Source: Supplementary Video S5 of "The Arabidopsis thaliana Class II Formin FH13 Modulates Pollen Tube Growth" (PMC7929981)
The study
Formins are proteins that nucleate and organise actin. The authors study FH13, a Class II formin expressed in Arabidopsis thaliana pollen, using T-DNA insertion mutants and plants expressing fluorescently tagged FH13, and test what it does in pollen germination and pollen tube growth in vitro.

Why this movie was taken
It is part of the examination of the actin cytoskeleton in living pollen tubes with and without FH13. It shows a growing pollen tube from a plant homozygous for fh13-1, a loss-of-function allele, expressing LifeAct-GFP (green), a marker of filamentous actin. Video S4 is the wild-type counterpart. Pollen was germinated on solid medium and imaged by spinning disc confocal microscopy with a 100× oil objective. Single panel, fluorescence channel only. The printed clock runs from 0 to 120 s over 25 frames, so about 5 s apart. Scale bar 10 µm. Whether each frame is a single optical section or a projection is not stated.

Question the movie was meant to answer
How is filamentous actin arranged along a pollen tube lacking functional FH13, and how does it behave over time?

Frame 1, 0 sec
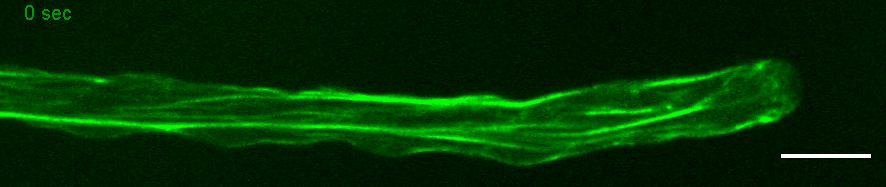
A pollen tube is a single cell that extends only at its apex, where secretory vesicles fuse with the plasma membrane and deliver new wall material. Actin supplies the transport system: in pollen tubes generally, long bundles along the shank serve as tracks for myosin-driven organelles, while finer, fast-turning-over filaments, made partly by formins at the apical membrane, organise vesicles near the tip. Formins add actin monomers at filament barbed ends, and some also bundle filaments. This tube lacks functional FH13, so the movie asks which arrays can still be built and remodelled without it. Other formins, such as the Class I members FH3 and FH5, are known to act in Arabidopsis pollen and could compensate.

At the start, the mutant tube has a well-polarised actin array. LifeAct-GFP marks thick cables running mostly lengthwise, both at the cortex and deeper inside, and one cortical cable follows the tube's bend. Shorter, slightly oblique bundles lie in the distal shank. Bright actin lines the subapical flanks, while the apical dome carries weaker, finer signal. FH13 is therefore not essential for making long cables, though subtler defects need the wild-type comparison. One frame cannot show growth or turnover, and LifeAct itself can stabilise filaments.

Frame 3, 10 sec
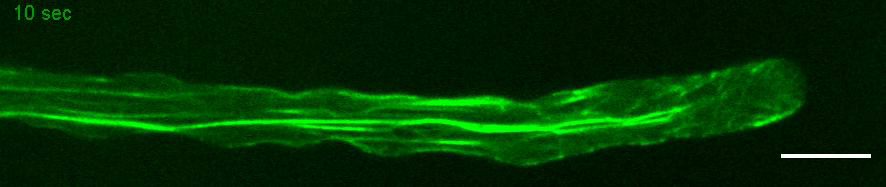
The mutant tube is remodelling its actin bundles within seconds, so loss of FH13 has not frozen the array. At the bend, the separate deep strands give way by 5 s to one dominant cable, which at 10 s is thick and forks toward the tip. Lateral gathering and crosslinking of existing filaments, probably helped by myosin-driven streaming, is a likelier explanation than a whole cable polymerising anew, though a cable swinging into the focal plane could look the same.

Meanwhile, the cortical cable on the inner side of the bend loses continuity, leaving a gap and short bundles ahead of it; severing, unbundling or movement out of focus could each do this. Nearer the tip, the long bundle along that same flank is replaced by short, oblique filaments and spots, while the opposite flank stays bright. The apex may have advanced about half a micrometre, consistent with growth but too little to measure a rate.

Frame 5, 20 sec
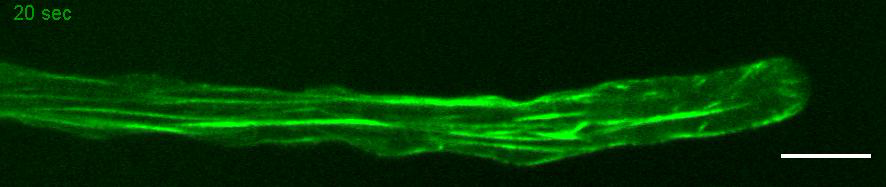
The mutant tube's dominant cable starts to come apart at the bend: at 15 s one cable still runs straight through, but crossing strands now flank it, and by 20 s several separate bundles span the tube's width. One ends in a sharp, bright kink close behind the bundle that remains in front. Loss of crosslinks plus pulling or buckling, probably from myosin-driven organelle traffic, would explain this better than wholesale depolymerisation, since bright actin remains nearby.

Ahead of the bend, the front of the deep cable lies roughly 4–5 µm nearer the tip than at 10 s. That is 0.4–0.5 µm/s, close to the 0.43 µm/s measured for single filaments in the shank of Arabidopsis pollen tubes (PMC4287052), so elongation at the front is possible; sliding, added crosslinks or refocusing could do the same. The cortical actin on the inner bend is continuous again, making lateral or focal movement likelier than lasting severing for the earlier gap.

Short oblique filaments now stand out at the dome and subapical flanks, so fine apical actin still forms without FH13. The apex gains another 0.5 µm, mostly by 15 s, so the tube is growing.

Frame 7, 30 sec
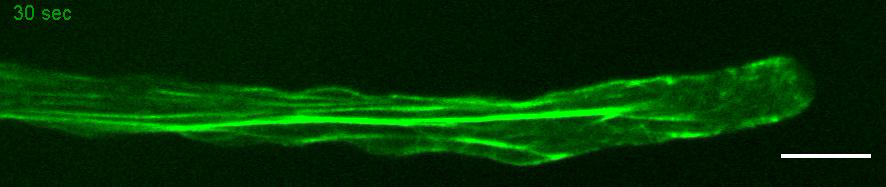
The mutant tube has rebuilt a dominant deep cable, so bundles gather, splay and gather again within about 20 s without FH13. At 25 s the bend still held separate strands between a bright rear bundle, ending about 15 µm behind the bend, and a bright bundle in front. By 30 s one thick cable runs continuously for about 50 µm from the rear shank through the bend, with a short side strand joining near its front. Extending the rear bundle over the new stretch of more than 25 µm in 5 s by polymerisation would need over 5 µm/s, more than ten times the 0.43 µm/s measured for filaments in Arabidopsis pollen tube shanks (PMC4287052). Alignment and crosslinking of existing bundles is far more plausible; zipping of filaments into bundles has been seen directly in such shanks (PMC4287052). A cable shifting into focus remains possible.

The kinked knot shrank to a spot by 25 s and is gone by 30 s, through unbundling, disassembly or transport.

The deep cable's earlier advance did not last: its thick part now stops nearly 20 µm behind the apex, leaving a thinner strand and finer actin ahead and brighter patches at the flanks. The apex has now advanced about 1.5 µm in 30 s, or 3 µm/min, close to the 2.5 ± 1.0 µm/min reported for Arabidopsis tubes crossing agarose medium after leaving a cut style (PMC1489931).

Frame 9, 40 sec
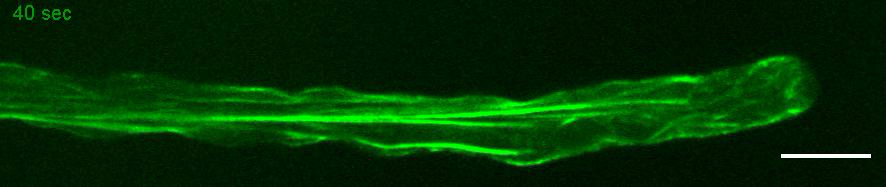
The mutant tube's thick cable is coming apart from its front. It persists through 35 s, but by 40 s it has forked roughly 20 µm behind its former front, while the rear portion remains joined. Partial loss of crosslinks, with the arms pulled apart by organelle traffic, probably explains this better than breakdown of the whole cable, though a depth shift could alter what is in focus.

The arm nearer the inner bend now reaches about 6–7 µm farther toward the apex. That would be about 1.3 µm/s, some three times the filament elongation rate measured in Arabidopsis pollen tube shanks (PMC4287052). As faint strands already lay ahead, bundling onto them or sliding is likelier than growth of the arm. On the outer flank, separate segments give way to a nearly continuous bundle about 18 µm long, so gathering and splaying occur side by side without FH13.

At the apex, finer actin becomes clearer as curved filaments behind the dome, with weak signal at the extreme tip. The apex gains another 0.4 µm, so growth continues while the cable that points toward it comes apart.

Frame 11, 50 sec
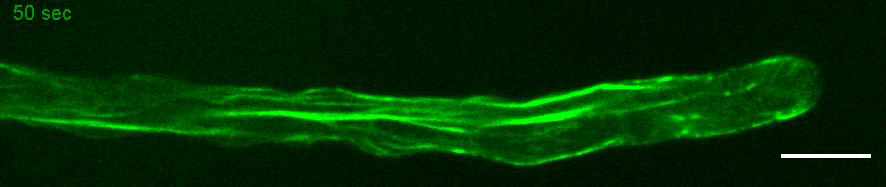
The mutant tube breaks up its long deep cable and regroups actin along the inner bend. The fork's inner arm disappears by 45 s as a thick bundle forms 1–2 µm closer to that cortex, lengthening to about 17 µm by 50 s. The arm probably swung outward and zipped onto faint cortical strands, though refocusing could contribute.

The remaining deep actin grows diffuse at 45 s, then forms two offset bundles by 50 s. The front one, about 11 µm long, appears where weaker strands already lay, again favouring bundling over new polymerisation. The outer-flank bundle fades and splays into thin strands, so its gathering was also brief. By contrast, a cortical bundle along the outer flank of the rear shank stays in place, so it is mainly the deep and mid-shank bundles that keep changing arrangement.

Behind the apex, curved filaments give way to spots and short fragments, possibly from severing or from filaments crossing the focal plane. The apex advances another 0.4 µm, so growth continues steadily throughout this remodelling.

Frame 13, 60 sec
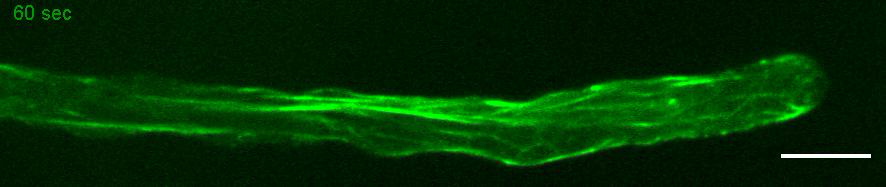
The mutant tube fuses its two offset deep bundles into one cable and loosens it again within 10 s. By 55 s the cable runs about 35 µm into the bend, too far for end-on polymerisation, so alignment and crosslinking are again likelier. By 60 s a neighbouring strand has brightened and the two bundles meet or cross behind the bend, then fan out toward it, as if filaments were exchanged between bundles. Overlap in depth could mimic this.

The inner-bend bundle splits into separate segments behind and ahead of the bend, while finer strands spread through the shank in front. Cortical bundles along the outer bend and rear shank persist; membrane anchorage might steady them.

Curved filaments form a clearer mesh behind the dome at 55 s, then weaken, so fine apical actin also turns over or shifts focus without FH13. The apex gains roughly 0.7 µm; its total of about 3 µm in 60 s keeps growth near 3 µm/min.

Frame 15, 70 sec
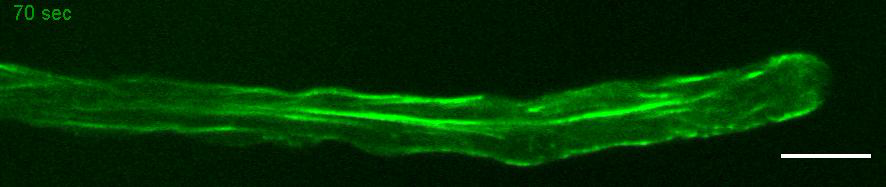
The mutant tube separates the two bundles that met behind the bend and then rebuilds a long deep cable. By 65 s they run parallel about 2 µm apart, so their contact was brief and may have been only a crossing, weakening my suggestion of filament exchange.

In the distal shank, weak strands give way to a bright oblique bundle at 65 s, which lies straighter by 70 s. The deep cable now continues through the bend for over 40 µm, though more faintly there, as though two bundles overlap and are being crosslinked end to end. Tension from myosin-driven traffic could straighten them; refocusing could contribute.

The inner cortical bundle's blunt front moves about 2.5 µm forward in 5 s, roughly 0.5 µm/s. Polymerisation could achieve that, as could sliding or added crosslinking, since weak actin already lay ahead.

Subapical actin brightens on the inner flank and remains along the opposite one, leaving weaker signal at the extreme tip; without FH13, this cortical lining still forms. The apex advances only slightly.

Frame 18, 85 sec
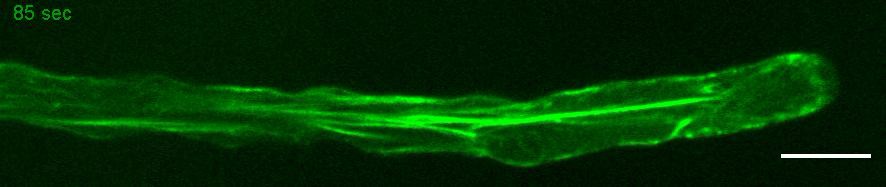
The mutant tube loosens its deep cable at the bend and then rejoins it, so the end-to-end link I proposed at 70 s was not yet secure. The rear half splays into several crossing strands by 80 s, while the front half stays intact and straight. By 85 s one thick cable runs through the bend for nearly 50 µm. Rejoining within 5 s again favours crosslinking of existing bundles, though refocusing could add to it. A blunt strand still diverges toward the outer cortex and stops beside a rounded, bundle-free region 5–6 µm wide that fills the outer bulge, perhaps a vacuole or other large organelle that bundles must pass around.

The cable's front gains about 4 µm in 15 s, unevenly, and now stops roughly 13 µm behind the apex. Elongation or sliding could do this.

Nearer the tip, a straight bundle about 10 µm long crosses obliquely from the outer flank at 75 s but is gone by 85 s, leaving cortical lining around a dimmer core. A bundle on that flank shortens into a kinked piece angled inward, probably buckled or pulled by myosin-driven traffic. The apex advances roughly 0.9 µm.

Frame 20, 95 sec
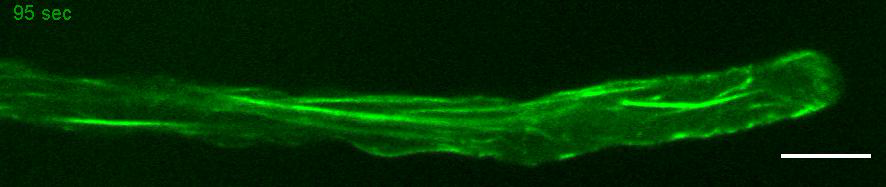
The mutant tube takes its long cable apart again, so the rejoining at 85 s was also temporary. At 90 s the cable is thinner but still continuous through the bend, with a kink and a dimmer stretch ahead of it, and its front lies about 3 µm farther forward in a bright knob. By 95 s the dimmer stretch has given way: the rear part fans into several strands, some along the inner flank, while a separate bundle about 14 µm long lies ahead with a blunt rear end and a front hooked toward the inner cortex. Lost crosslinks, severing and pulling by myosin-driven traffic could combine here; a depth shift could exaggerate the gap.

The strand diverging toward the outer cortex loses about 5 µm by 90 s and then fades among the fanned strands. Unbundling, shortening or a shift in depth could each explain this; the short fragments seen at 90 s lie farther forward, beside the front half of the cable, so they do not show that this strand was severed. The kinked outer-flank piece straightens to about 7 µm, then vanishes, consistent with released buckling.

The rear cortical bundle persists, as expected if the membrane anchors it, although persistence alone does not show anchorage. The apex gains about 0.6 µm.

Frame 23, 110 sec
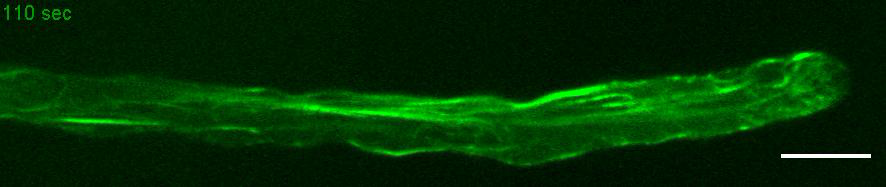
The mutant tube dismantles its detached front bundle and shifts bundling back to the inner bend. By 100 s the hooked front is gone, leaving a straight piece about 10 µm long that lies 1–2 µm nearer the outer cortex, so the bundle has either moved or been replaced by a neighbour. By 105 s only faint strands and diffuse signal remain there, favouring unbundling or severing over end-wise shrinkage alone, though it could have left focus. Meanwhile a short oblique inner-bend bundle thickens and by 110 s spans roughly 10 µm back to the bend, with a thin hairpin strand beside it, probably buckled. Behind the bend, the fanned strands gather into two main bundles by 105 s, then partly merge but splay toward the bend.

The outer subapical bundle brightens and forks, then fades to cortical spots. Fine actin fills more of the dome, and by 110 s curved filaments outline a dark area about 4 µm wide behind it, possibly around an organelle. Far back in the shank, thin actin curves around a body nearly as wide as the tube, probably a vacuole or nucleus. Without FH13, fine apical actin can still rearrange within seconds. The rear cortical bundle persists but shortens; the apex gains about 0.6 µm.

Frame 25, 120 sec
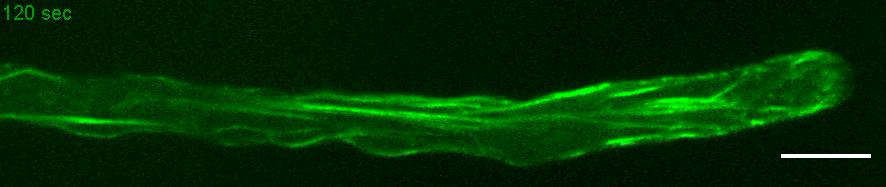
The mutant tube rebuilds bundles in the distal shank and, within 5 s, rearranges them again. By 115 s the hairpin gives way to a kinked strand that nearly meets another bundle ahead, and together they span about 16 µm toward the inner subapical flank. Pulling may have unfolded the hairpin, but joining of separate bundles is also likely, since one-ended growth over that distance would be too fast. Two deep strands extend ahead of the bend alongside it.

By 120 s the kinked strand is replaced by a short oblique piece, and the deep strands fade at the bend. Their front parts probably gather into a thick bundle about 8 µm long, tethered by a thin strand to the inner flank; refocusing could contribute. The outer flank also thickens.

The dome keeps its cortical lining around a dimmer core, and the rear bundle still persists. The apex gains about 0.4 µm, bringing the total to nearly 6 µm in 120 s, so growth was sustained at about 3 µm/min. Without FH13, the tube still builds and rapidly remodels both long bundles and fine apical actin; whether their order or turnover is altered needs wild type.

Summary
A pollen tube grows by adding membrane and wall at its apex, supplied along actin tracks. In this *fh13-1* tube, the apex advanced about 5.9 µm in 120 s, or 2.9–3.0 µm/min, at a nearly even pace. This is ordinary: 2.5 ± 1.0 µm/min is reported for Arabidopsis tubes crossing agarose medium after leaving a cut style (PMC1489931). The outer bulge at the bend stayed put, as expected if only the tip expands.

Behind the tip, LifeAct-GFP marked mostly lengthwise bundles that gathered and splayed repeatedly. A long deep cable formed by 30 s, forked by 40 s, reformed at 55 s, 70 s and 85 s, and broke apart at 95 s. By 120 s, shorter bundles occupied the distal shank. Many assemblies were far faster than the 0.43 µm/s at which filaments elongate in Arabidopsis pollen tube shanks, where zipping and unbundling have been seen directly (PMC4287052). Crosslinking and sliding of existing filaments, probably with myosin-driven pulling, are therefore likelier, although refocusing could contribute. Fine actin lined the dome and rearranged within seconds. A rear cortical bundle outlasted most others.

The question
The movie answers the question partly. Without functional FH13, this tube has lengthwise bundles along its shank (0, 30 and 85 s), patchy bright actin on the subapical flanks, and finer filaments and a cortical lining at the dome (60, 85 and 120 s). The array is dynamic: the deep cable dominates at 30 s, overlaps or crosses other bundles at 60 s, is rejoined at 85 s and has given way to shorter bundles by 120 s. FH13 is therefore not essential for these arrays or for tip growth. The wild-type tube of Video S4 looks broadly alike: it has lengthwise bundles, lasting cortical bundles and a finely lined dome, and advances about 6.3 µm in 120 s. Its distal shank changes from frame to frame about as much as the mutant's, while its rear shank changes less. One tube of each, in different focal planes, cannot show whether FH13 alters bundle number, order or turnover, and 5 s sampling cannot follow single filaments.

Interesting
First, the long bundles' front moved independently of growth. It lay about 10 µm behind the apex at 0 s, 20 µm at 30 s and 13–14 µm at 85 and 120 s, while extension stayed nearly even. Short-term growth may depend more on apical actin than on where cables end. Confidence is moderate; fast volumetric imaging with a vesicle marker would test it.

Second, a cortical bundle persisted in the rear shank, dimming near 65–70 s and later shortening, while deep cables reorganised. This suggests membrane or wall anchorage. Confidence is low, because depth matters and until about 35 s this bundle was continuous with the deep cable. Lasting cortical bundles in wild type suggest it is not peculiar to the mutant. Plasmolysis could test it, as could imaging with FH3, which is anchored in the shank membrane and bound to its stable bundles; FH5 is confined to the tip (PMC9232206).

Third, bundles kinked, formed a hairpin and straightened (kinked piece at 85 s; hairpin at 110 s), suggesting compression and pulling by myosin traffic. Confidence is moderate for buckling and low for the cause. Imaging the *myo11c1 myo11c2* double mutant, which has slower organelles and less-organised pollen tube actin (PMC10346980), at subsecond intervals would help, as would a second actin marker to check for LifeAct effects.

